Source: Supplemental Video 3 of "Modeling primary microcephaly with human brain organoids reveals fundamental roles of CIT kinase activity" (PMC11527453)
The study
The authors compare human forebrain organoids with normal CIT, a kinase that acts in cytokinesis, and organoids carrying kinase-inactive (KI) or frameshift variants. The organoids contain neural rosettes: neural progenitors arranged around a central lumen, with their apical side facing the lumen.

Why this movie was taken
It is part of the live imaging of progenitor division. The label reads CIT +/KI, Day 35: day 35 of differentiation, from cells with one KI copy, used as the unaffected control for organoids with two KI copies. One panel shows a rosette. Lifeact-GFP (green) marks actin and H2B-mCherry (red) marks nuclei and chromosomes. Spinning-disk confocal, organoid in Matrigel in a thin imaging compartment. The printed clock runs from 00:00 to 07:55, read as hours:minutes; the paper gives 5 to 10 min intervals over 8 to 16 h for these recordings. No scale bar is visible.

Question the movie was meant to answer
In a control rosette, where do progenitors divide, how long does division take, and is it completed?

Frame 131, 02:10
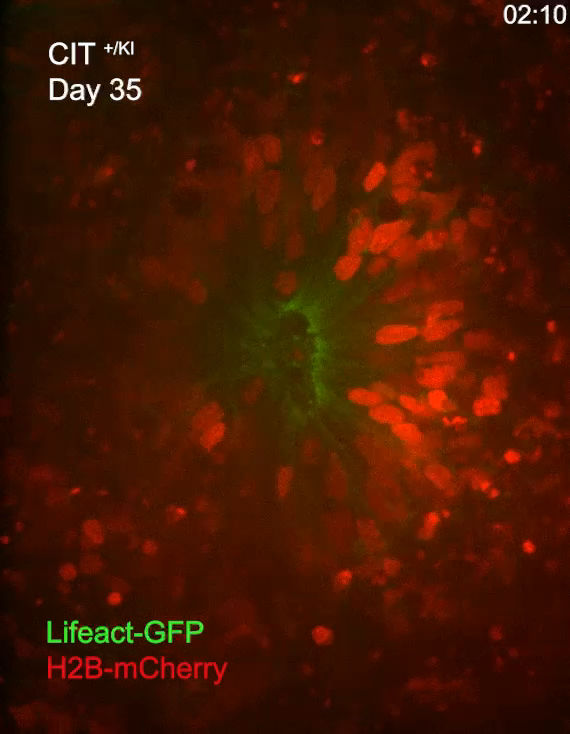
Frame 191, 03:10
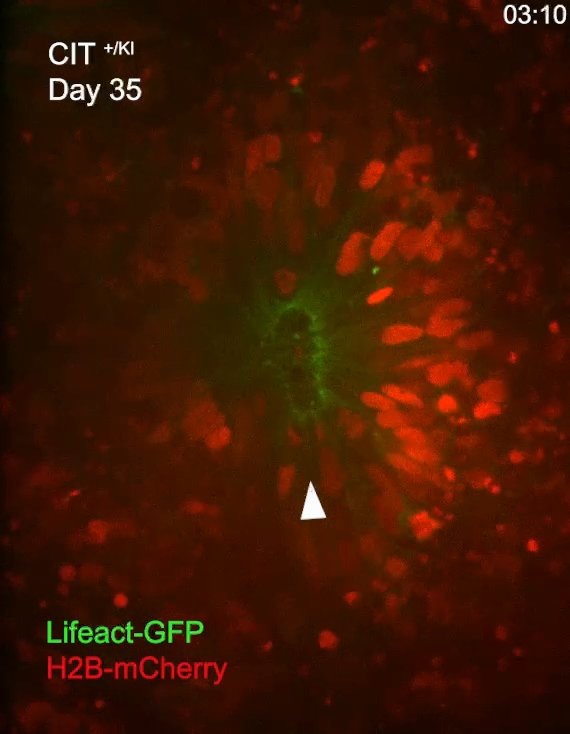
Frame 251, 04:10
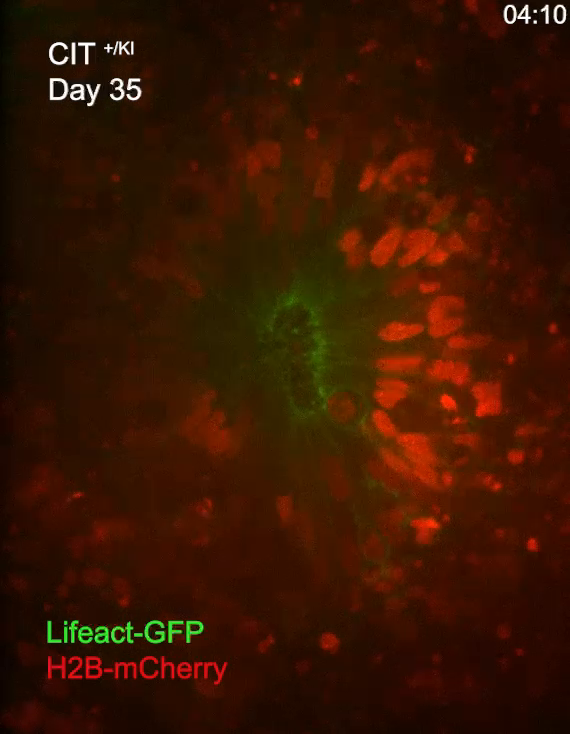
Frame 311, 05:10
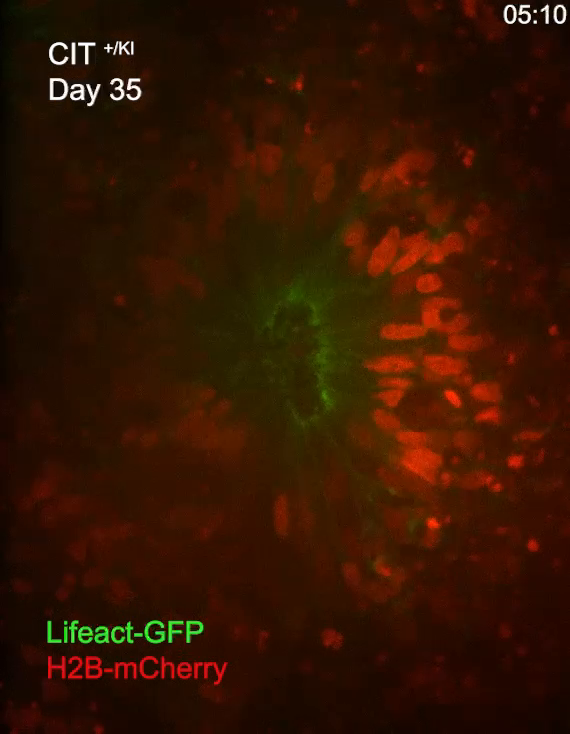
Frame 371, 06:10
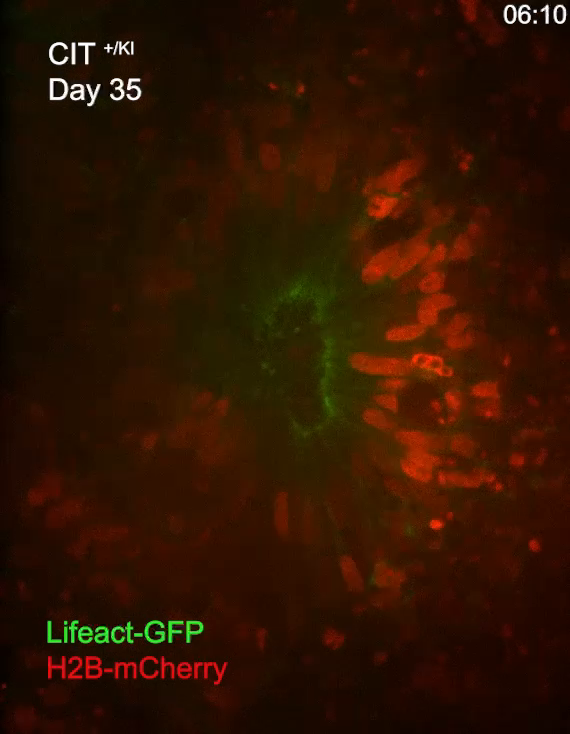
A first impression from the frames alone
Rounded voids appear and grow hours before nearby nuclei hollow, suggesting vacuolation as well as, or before, apoptosis. Seen: a small dark rounded space opens in the upper bright group by about 01:20-01:35. A second dark space is beside it by about 03:25, and the area widens to a large oval by 07:30-07:55. A second rounded, dim void is clear on the lower flank from about 04:05 and persists to the end, with wedge-shaped nuclei at its border. Ring nuclei appear only from about 05:40, and late ones (07:30-07:55) lie at the lower edge of the upper void. Inference: swelling vacuoles (hydropic, endosomal or methuosis-like) or swollen cells may come first and deform nuclei. The order is unusual for simple apoptosis, where cells mostly shrink. Spaces left by lost cells, or local fluid accumulation, remain possible.

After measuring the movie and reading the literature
Dark round holes persist in a control rosette
In one control brain-organoid rosette, four dark round holes lie among the progenitor nuclei, one of them enlarging in view and three coming to lie together, but two holes and much dead-cell debris are there from the start, so the movie does not show that holes come before or cause cell death.

The claim that holes come before cell death was tested here and fails. What the holes are could not be tested: that needs the original z-stacks, a membrane marker, a caspase or permeability reporter, a fluid tracer and unimaged controls.

The first reader saw real dark spaces but misdated them. In the upper bright group of this CIT +/KI rosette, two of the four holes followed are already there by 00:15, an hour before the claimed opening. One waxes and wanes, one drops below detection and returns, a third appears by 04:00. From 05:00 they lie together as an oval of about 1,000-1,200 px² that holds to the end. Its late size is mostly joining.

Only the lower hole, one of four, enlarges strongly by itself: absent at 03:30 at the main threshold, about 1,350 px² by 06:00-07:00. The rise survives stricter thresholds, but at the loosest one a diffuse dark area is present earlier. Nuclei around it move outward by about 6 px, yet they did so by about 5 px before it was visible, and it is grey before it is dark. A body growing out of plane, or one moving into it, fits equally. The lumen also widens after 04:30, so tissue or section is changing.

Compact bright debris lies beside the lower site from 00:10, and about 55 compact spots are present then. Debris is seen inside two of four holes. No dying cell was followed into any hole. Ring nuclei do come late, from 05:40; one is followed from ring to dense ball in about an hour, the usual look of apoptotic condensation. Two of five rings are close to a hole, but overall they are not clearly nearer than other nuclei. The number of detected holes does not rise in this movie.

Holes occur in two of three other organoid movies: FS/FS from the first frame, and +/+, where detections rise late. One FS/FS hole has an actin crescent and keeps its size for over four hours, which suggests a vacuole or phagosome but not growth.

Figures 4-6 and S4-S6 and the text passages read do not mention the holes; Figure 6 shows caspase- and TUNEL-positive cells in controls. The nearest opened paper lists vacuole formation as a phototoxicity sign. My best account, at about 45%, is spaces left by ordinary organoid cell death; drift through the plane is the main rival. Methuosis has no positive evidence. Interest is low.

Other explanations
1. Holes or unlabelled round bodies moving through the plane: about 25%. FOR: right upper hole disappears and returns; left one waxes and wanes; lower one is grey before dark with earlier outward flow; lumen dark area rises from about 2,600 to 4,300 px² after 04:30; lateral drift about 5 px. AGAINST: perfect focus stated, flank contrast rises smoothly (0.062 to 0.081) with no focus jump. Needs the z-stack.
2. Vacuole or phagosome, including methuosis-like vacuolation or engulfment by live progenitors: about 15%. FOR: round outlines, debris in 2 of 4, one FS/FS hole with an actin crescent at stable size 660-930 min. AGAINST: no host cell assignable in 0 of 4 holes tested by eye; stable size in the FS/FS example is not growth; no endosomal marker.
3. Light-induced swelling or vacuolation as sole cause: about 10%. FOR: late rings; holes rise late in +/+; vacuole formation is a listed sign of phototoxicity. AGAINST: holes at frame 1 in main and FS/FS; no rise in count in main; low laser power stated. Needs unimaged controls.
4. Display or bleaching artefact: under 3%; dark in both channels against local background.

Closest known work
Nearest opened: PMC11567556 (passages): phototoxicity in live-imaged intestinal organoids; its background names vacuole formation and blebbing as phototoxicity signs. Same: live-imaged organoid. Differs: mouse gut, no tracking of individual holes, mainly expression and function.
PMC11393741 (opened, passages): oncosis review; swelling and vacuolation, able to coexist with apoptosis in one lesion. Differs: no neuroepithelium.
PMC12390842 (opened, passages): small lumens fuse and enlarge in human brain organoids over days 4-9. Same: merging spaces in neuroepithelial organoids. Differs: true lumens, earlier stage.
PMC3118192 (abstract only): methuosis in glioblastoma, drug-induced. PMC10820749 (abstract only): Müller glia engulf dying cells in zebrafish retina.
Left as new: only the description of 4 holes over 8 h in the nuclear zone of one human rosette, of unknown identity. No paper with that was found, but search covered titles and abstracts only.

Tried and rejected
Genotype comparison of hole counts: not made; the detector marks lumen pockets and tissue edge, misses visible holes, depends on threshold, and FS/FS has focus jumps. One flow and sharpness script gave no output and was rerun as two. Hole-ring proximity: no clear association, n=5. Steady growth of the upper void: rejected; it is several holes coming together. Mitotic cells as the long-lived holes: rejected by eye, no chromosome mass over hours; a round dark body by the +/+ lumen does hold a red nucleus and is probably dividing.

